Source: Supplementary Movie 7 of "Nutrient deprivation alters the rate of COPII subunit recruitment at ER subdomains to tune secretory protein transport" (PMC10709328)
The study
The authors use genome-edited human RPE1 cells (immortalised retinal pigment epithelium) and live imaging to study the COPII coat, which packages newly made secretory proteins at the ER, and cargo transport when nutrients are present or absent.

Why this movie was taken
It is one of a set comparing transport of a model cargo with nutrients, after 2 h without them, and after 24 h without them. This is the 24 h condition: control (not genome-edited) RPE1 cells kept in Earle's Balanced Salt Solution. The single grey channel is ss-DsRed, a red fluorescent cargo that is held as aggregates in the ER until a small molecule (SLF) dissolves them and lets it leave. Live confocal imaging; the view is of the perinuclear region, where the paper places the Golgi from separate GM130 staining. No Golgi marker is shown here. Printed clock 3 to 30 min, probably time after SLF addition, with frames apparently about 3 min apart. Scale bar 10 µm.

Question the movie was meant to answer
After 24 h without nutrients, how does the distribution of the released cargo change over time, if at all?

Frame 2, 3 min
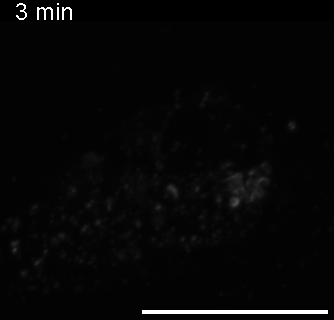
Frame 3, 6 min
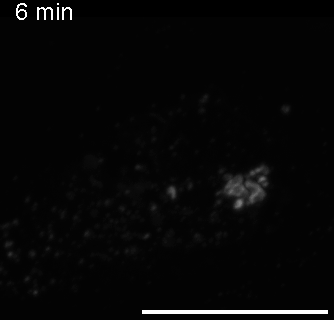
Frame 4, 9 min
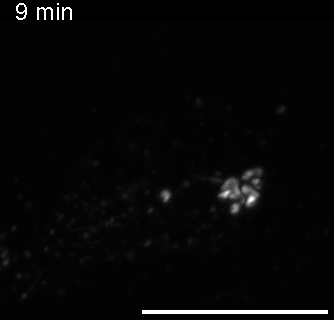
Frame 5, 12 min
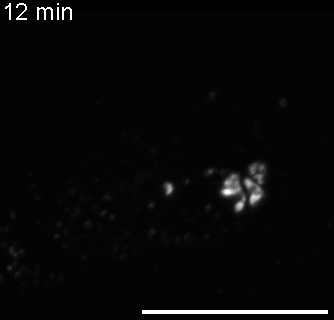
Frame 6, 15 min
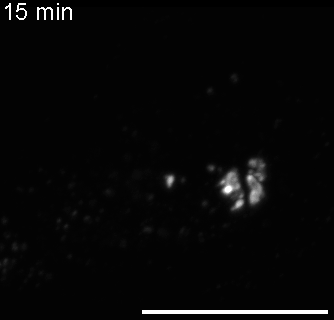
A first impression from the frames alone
A detached compartment loads early, collapses from a hook to a compact body, and keeps its cargo while the Golgi empties. Seen: the body is already visible at 3 min, as conspicuous as the Golgi patch. It is hook- or crescent-shaped with a dim centre until about 12 min, a wedge at 15 min, and compact and bright from 18 to 30 min. The Golgi-like elements lose a large part of their signal after 21 min but this body does not. Known: prolonged starvation generally raises autophagy and lysosome activity, and cup-shaped ER-associated compartments occur in autophagy and ER-phagy. Inference: it could be an endolysosome or autophagic compartment capturing released cargo, a curved pre-Golgi cluster that condensed, or an isolated mini-stack that receives cargo but lacks exit machinery. Early loading argues against a purely post-Golgi lysosome. Failure to empty argues against an ordinary Golgi element.

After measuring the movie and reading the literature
Detached cargo body fills but fails to empty
In the one cell filmed after 24 hours of starvation, one small body about 4 µm from the main Golgi filled with released cargo nearly in step with it for 18 minutes, then kept that cargo while the Golgi lost about 40% of its own.

What cannot be tested comes first: the movie has no organelle marker, no second 24 h cell, no z-data and stops at 30 min. The finding is one body in one cell.

After 24 h of starvation a red cargo was released from the ER. Most filled a cluster beside the nucleus, taken as Golgi, and then left in small puncta. A body about 4 µm away behaved differently. From 3 to 18 min it held 6.5-8.4% of the Golgi signal while both grew more than threefold. Then they parted: the Golgi fell 42% by 30 min, while the body rose to 27 min and then dropped 7%. Late body pixels are clipped, so its retention is if anything underestimated. Whole-view signal fell 11% while puncta elsewhere rose from 16 to 51, so bleaching or defocus is an unlikely cause, although residual background softens the 11%.

The shape claim is weaker. A hook is clear at 3 min and the body is round at 18 min, but elongation returns at 21 min and partly at 27 min. No hole or closed ring is resolved. A punctum near the same place at 0 min may be a precursor.

The likeliest identity, about 45%, is a detached Golgi piece with slow or failed export: it loads nearly in parallel, and the paper's GRASP65 images show round scattered bodies at 24 h. Against it, both halves of the Golgi emptied meanwhile, and the body lagged slightly and gained 41% after 15 min. An endolysosomal or autophagic compartment fits the continued gain and the GM130-negative cargo puncta in fixed cells, but not the early near-proportional loading unless it captures cargo straight from the ER. A stabilised exit site or ERGIC cluster fits early loading, but peripheral puncta faded while this body grew.

Load-then-retain at this size appeared in 0 of 3 other cargo movies. That negative is weak: each is one cell, the 2 h Golgi was still filling, and the tracker missed a small persistent punctum in the fed cell and a detached component in the Sec23b cell. Whether starvation matters is untested.

The paper text read does not report the body. Fig. 4a appears to show this cell cropped to exclude it, and Fig. 4b stops at peak accumulation. Golgi fragmentation is in the paper; residence times are known to differ between cargos. Unequal emptying inside one starved cell was not found in the searches, and remains a single case. Deciding it needs many 24 h and fed cells with GM130, TGN46, ERGIC-53, LC3 and LAMP1, longer filming, and bleaching of the body.

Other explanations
1. Endolysosome or autophagic compartment capturing cargo, about 25%. For: starvation; possible punctum at 0 min; continued gain while the Golgi empties; DsRed survives in lysosomes (established knowledge); GM130-negative cargo puncta at 30 min; a persistent punctum in the fed cell shows such bodies can exist. Against: 21% of its maximum already at 3 min and near-proportional loading, before post-Golgi carriers are seen; direct capture from the ER would be needed. A cup outline is not diagnostic. Untested: no LC3 or LAMP1.
2. Enlarged, long-lived ER exit site or ERGIC cluster, about 20%. For: early loading; Sec16a sites last about twice as long at 24 h. Against: peripheral puncta decline from 27 (6 min) to 16 (15 min) while this body grows. Untested: no ERGIC-53.
3. Undissolved or re-aggregated cargo, or an object moving into focus, about 10%. For: compact saturated late form, single channel. Against: about elevenfold gain over the 0 min punctum; smooth loading. Focus change is not fully excluded without z-data.
4. Bleaching, repeated frames or display scaling explaining the Golgi loss: unlikely.

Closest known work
Nearest: PMC10709328 (source; passages opened): same cells and cargo, Golgi fragmented after 2 and 24 h starvation. What is left as new: one outlying body that fills with the Golgi but does not empty with it. PMC12237403 (passages opened): nocodazole ministacks; residence times differ between cargos, exit is exponential; in what was read it does not compare fragments within one cell. PMC3787390 (passages opened): separated Golgi in fused cells exchange small cargo, while large soluble ssDsRed-FM4-hGH aggregates do not transfer; not starvation, no retaining fragment in what was read. PMC7390636 (opening passages): synchronised release from ER exit sites; no matching body in what was read. Not opened, abstract only: PMC6331724 (procollagen ER-phagy), PMC9102599 (granular Golgi ribbon). The searches matched only titles and abstracts of openly licensed papers; none described this.

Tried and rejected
Repeated frames. Bleaching or defocus as the main cause of Golgi loss, with the background caveat. Saturation as a cause of apparent retention: clipping hides body signal, so it works against the finding. Monotonic collapse to a ball: elongation returns at 21 and 27 min. Automatic tracking as proof of absence elsewhere: rejected, because it missed thresholded objects in movies 5 and 8. It also gave 1046 for the body at 18 min, against 12986 by direct measurement, probably a wrong peak in a saturated patch; direct values are used. One half of the main Golgi also retaining: no, 0.53 and 0.63 of maximum.

